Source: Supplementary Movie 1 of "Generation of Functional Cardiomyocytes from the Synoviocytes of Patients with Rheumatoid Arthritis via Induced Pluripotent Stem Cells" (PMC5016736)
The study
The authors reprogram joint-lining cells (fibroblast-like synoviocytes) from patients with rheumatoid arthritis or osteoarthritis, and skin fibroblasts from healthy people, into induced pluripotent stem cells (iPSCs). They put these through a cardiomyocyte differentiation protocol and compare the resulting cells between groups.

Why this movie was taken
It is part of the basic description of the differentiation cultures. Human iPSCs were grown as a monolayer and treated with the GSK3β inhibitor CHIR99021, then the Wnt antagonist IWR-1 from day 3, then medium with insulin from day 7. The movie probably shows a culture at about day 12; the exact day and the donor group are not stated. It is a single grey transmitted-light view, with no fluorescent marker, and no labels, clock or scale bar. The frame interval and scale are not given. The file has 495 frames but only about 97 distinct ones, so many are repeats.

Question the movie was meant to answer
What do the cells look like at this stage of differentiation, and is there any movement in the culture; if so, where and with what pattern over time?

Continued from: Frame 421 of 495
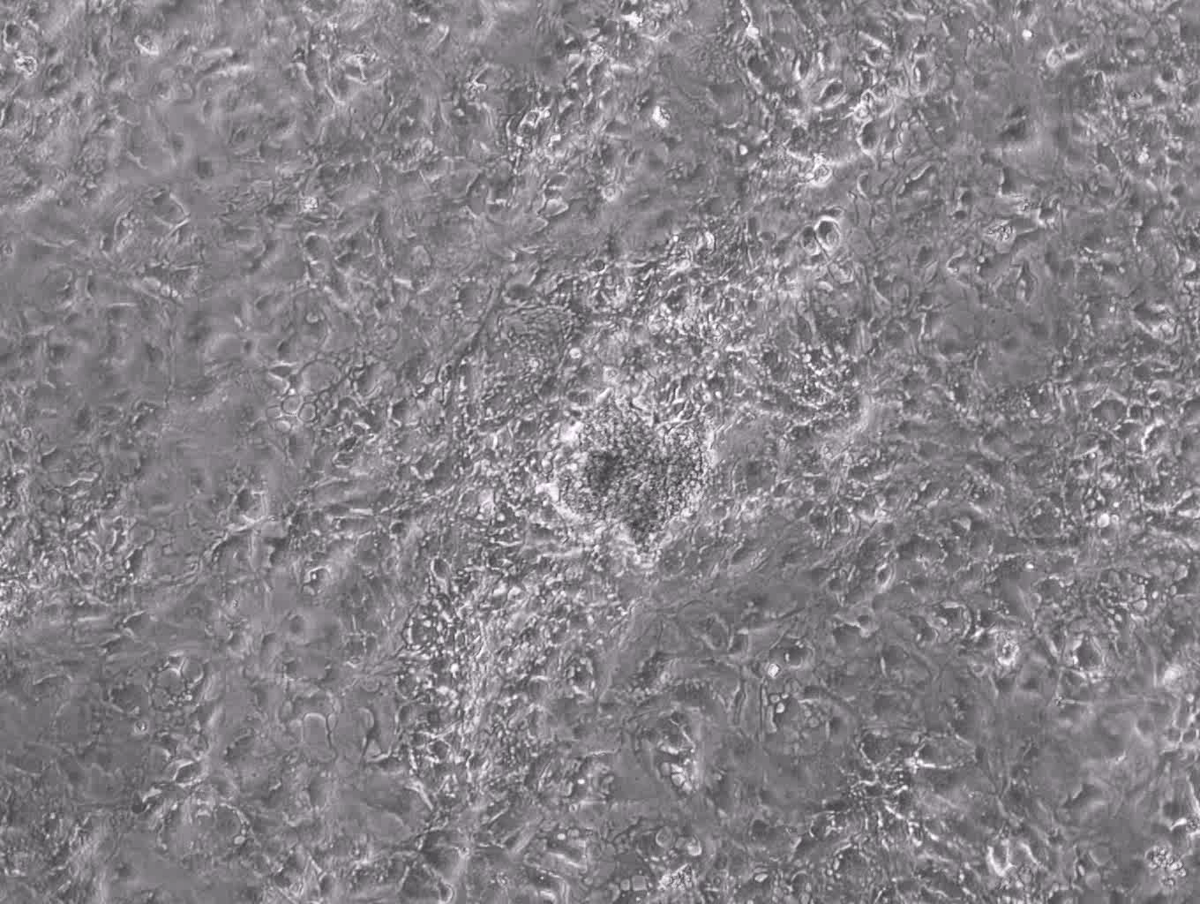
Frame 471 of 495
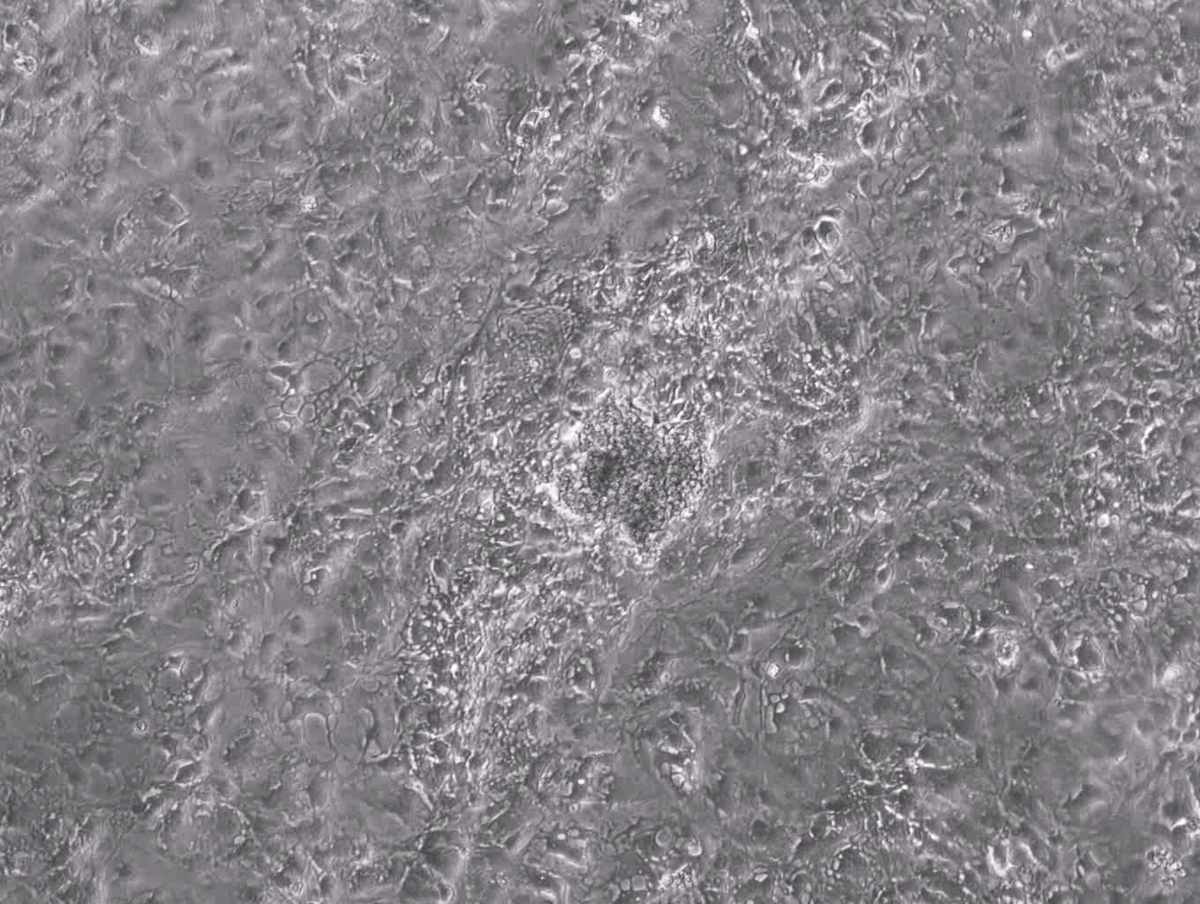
The mound contracts twice more and has just relaxed as this interval ends. It contracts at frame 428, as the earlier spacing predicted, relaxes at 439, contracts again at 461 and relaxes at 471. Each contraction takes about 1.4% off its projected area. The different grain at frame 471 is therefore the resting arrangement returning; at 463 the mound was still drawn in.

The stellate patch shortened at 449, between the two contractions, and let go as the mound contracted at 461. The full contractions since 235 began 31 to 33 frames apart, which is steady for a culture paced only by its own cells. By analogy with other iPSC cardiomyocytes, pacemaker-like currents and calcium cycling probably drive it, though only motion is seen. The whorled patch and the flat cells past the tip hardly move.

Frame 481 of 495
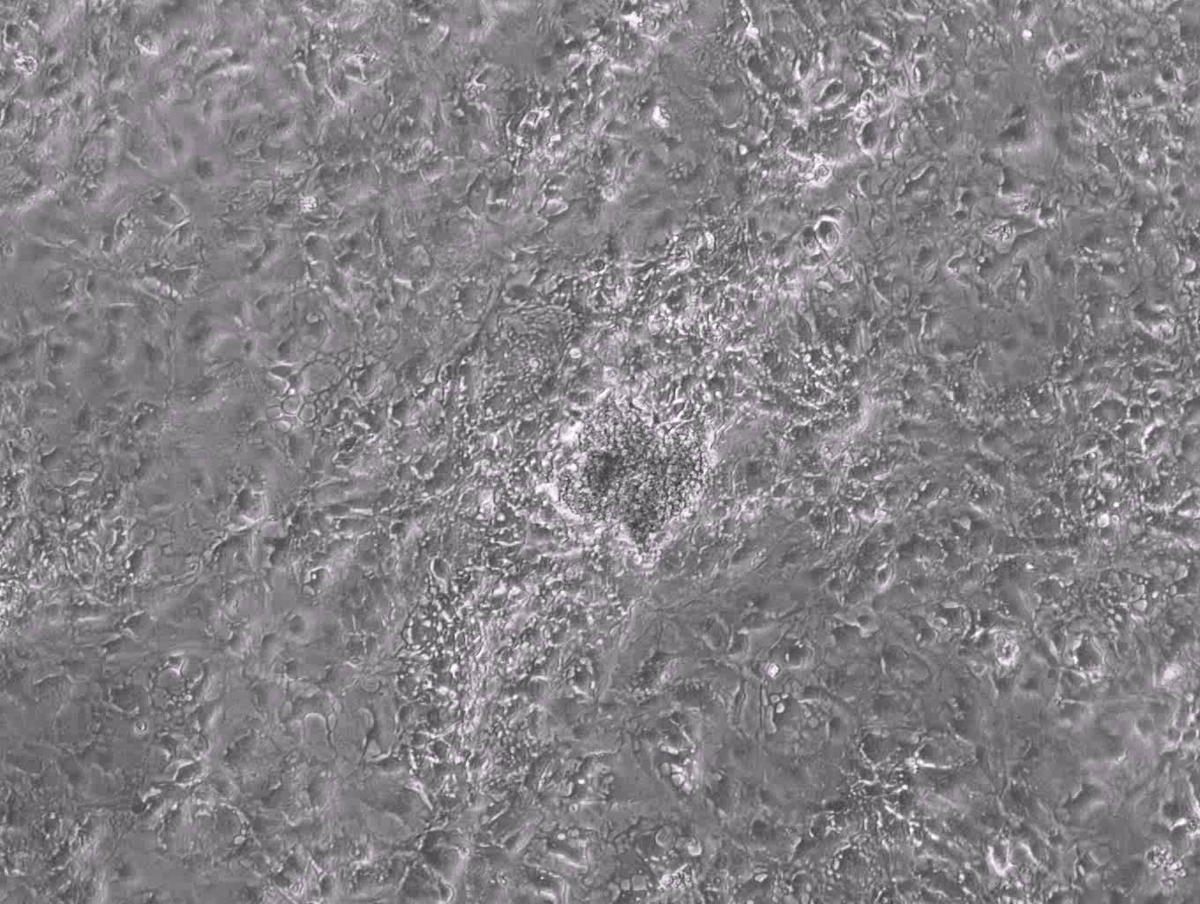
The mound is at rest through this short interval, having relaxed at frame 471. Its cells hold their resting positions to 481, and the stellate patch and the far patch are relaxed as well. The coarser grain at frame 481 appears across the whole sheet without moving any cells, so it is not a new contraction.

This is the quiet part of the cycle for every patch that has been contracting. The mound's resting size matches that of earlier rest phases, so repeated beating has not compacted it or torn it loose. Probably calcium is low and the pacemaking cells are moving back toward threshold, but nothing in the image reports either.

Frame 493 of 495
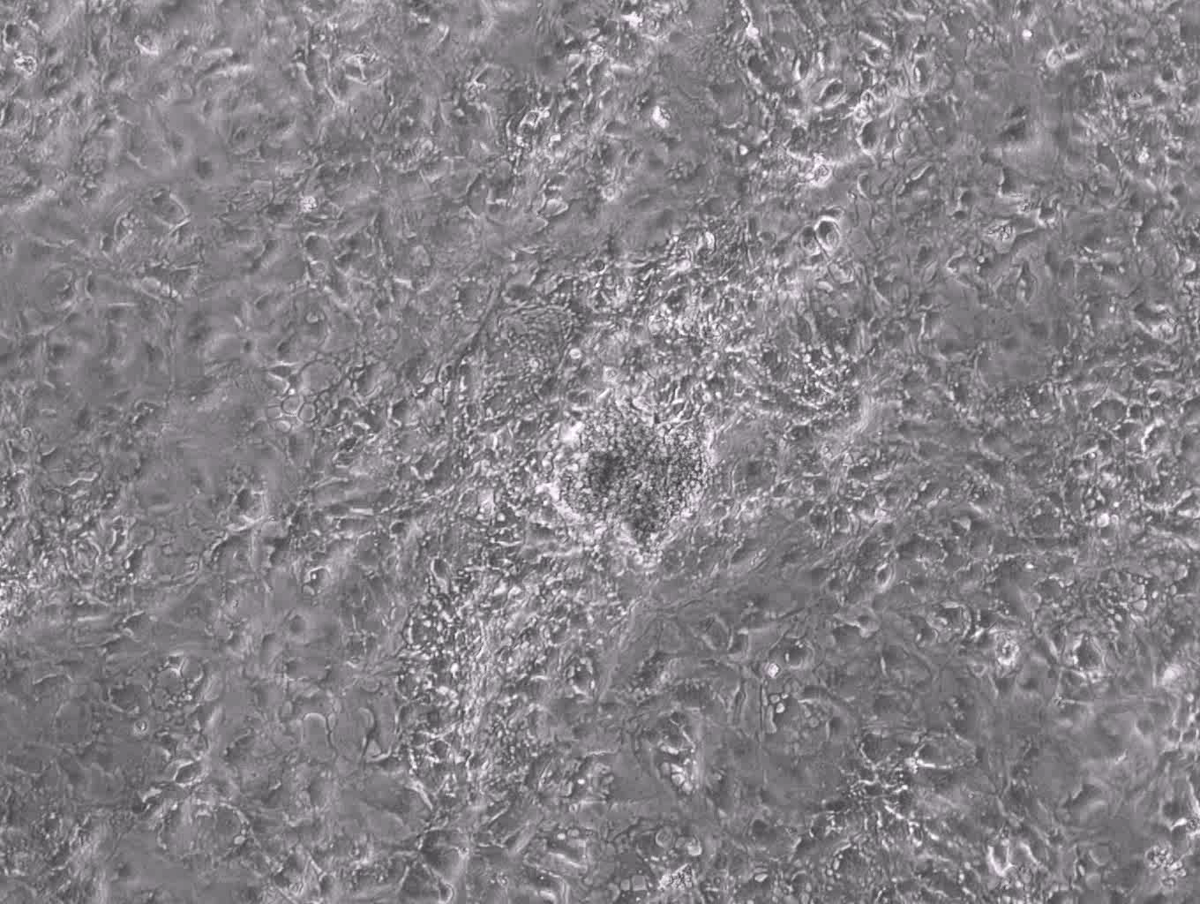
The mound is contracting as the movie ends. At frame 482 the stellate patch shortens with the mound almost at rest, and at frame 493 the mound draws in fully, losing about 1.5% of its projected area, with the upper band and the far patch moving along. The stellate patch has let go by then. The softer grain at frame 493 is partly an image refresh, but the inward displacement of the mound is far larger than anything in the still flat cells.

This contraction starts 32 frames after the one at 461 and is the ninth in the regular series that began at 235. The contraction is at least as strong as at the start, so the cells are not visibly tiring. Its relaxation falls after the last image. The regular, reversible shortening makes cardiomyocytes the best explanation for the mound, although troponin or α-actinin staining would be needed to prove their identity.

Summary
In this protocol, GSK3β inhibition drives iPSCs into mesoderm, and later Wnt blockade favours cardiac progenitors. Here the culture is a confluent, mixed sheet, with flat cells flanking a crowded band that contains a compact, granular mound. The mound beats throughout. It first shortens at frame 10, relaxes at 21, and repeats this to the end, losing about 1–1.5% of its projected area each time and returning to the same resting shape. Cells inside it move by no more than about 1% of its width, so the beat is easy to miss in stills. The band is tugged along, while the whorled patch and the flat cells past the mound's tip hardly move. A separate stellate patch, about three mound-widths away, also shortens. At first it does so together with the mound; later it is shortened while the mound is nearly at rest. A third patch on the opposite side later moves with the mound. No migration, retraction or progressive compaction is visible. Changes of grain at frames 121, 253, 361 and 481 are image refreshes across the whole sheet and are not beats.

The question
The movie answers it: the sheet is dense and uneven, and it contains beating areas. Movement is strongest in the mound, weaker in the crowded band, and separate in a few outlying patches; much of the thin sheet is still. From frame 235 the mound contracts nine times, at 235, 268, 300, 332, 364, 397, 428, 461 and 493, with starts 31–33 frames apart. Before about frame 185 the images are unevenly spaced and the rhythm cannot be judged. Images are held for about ten frames and each later cycle is shown by only three, so beats may have been skipped and the durations of contraction and relaxation are not measured. Real time is unknown, so no beats per minute can be given. Reversible, local shortening fits the beating cells the study describes from day 12, and other Wnt-inhibitor protocols report spontaneously beating clusters by day 8 or 9 [PMC7140528]. There is no marker here, so the cells' identity is inferred from their behaviour, and the donor group is not shown.

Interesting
First, the mound and the stellate patch contract out of step. Slow conduction between poorly coupled cells, or two independent pacemaker sites, would both explain this; other iPSC cardiomyocyte sheets start contracting from multiple sites during spontaneous beating [PMC7511828]. I am confident of the offset but not of its order within a beat. Calcium imaging at high frame rate, with connexin 43 staining, could decide.

Second, the mound does not shorten uniformly. In some images its body shortens while the zone above its tip is slightly stretched, and in the full contractions both shorten. I am fairly confident of the difference; uneven activation or different sarcomere content are guesses. Troponin T or α-actinin staining with confocal sections could test it.

Third, a patch beside the mound has a fine, curved, whorled texture, yet it hardly moves as the mound beats. Its cells may be firmly anchored or of a non-contractile lineage. I am moderately sure of the stillness, but its cause is a guess. Actin and vimentin staining, with traction-force mapping, could test it.

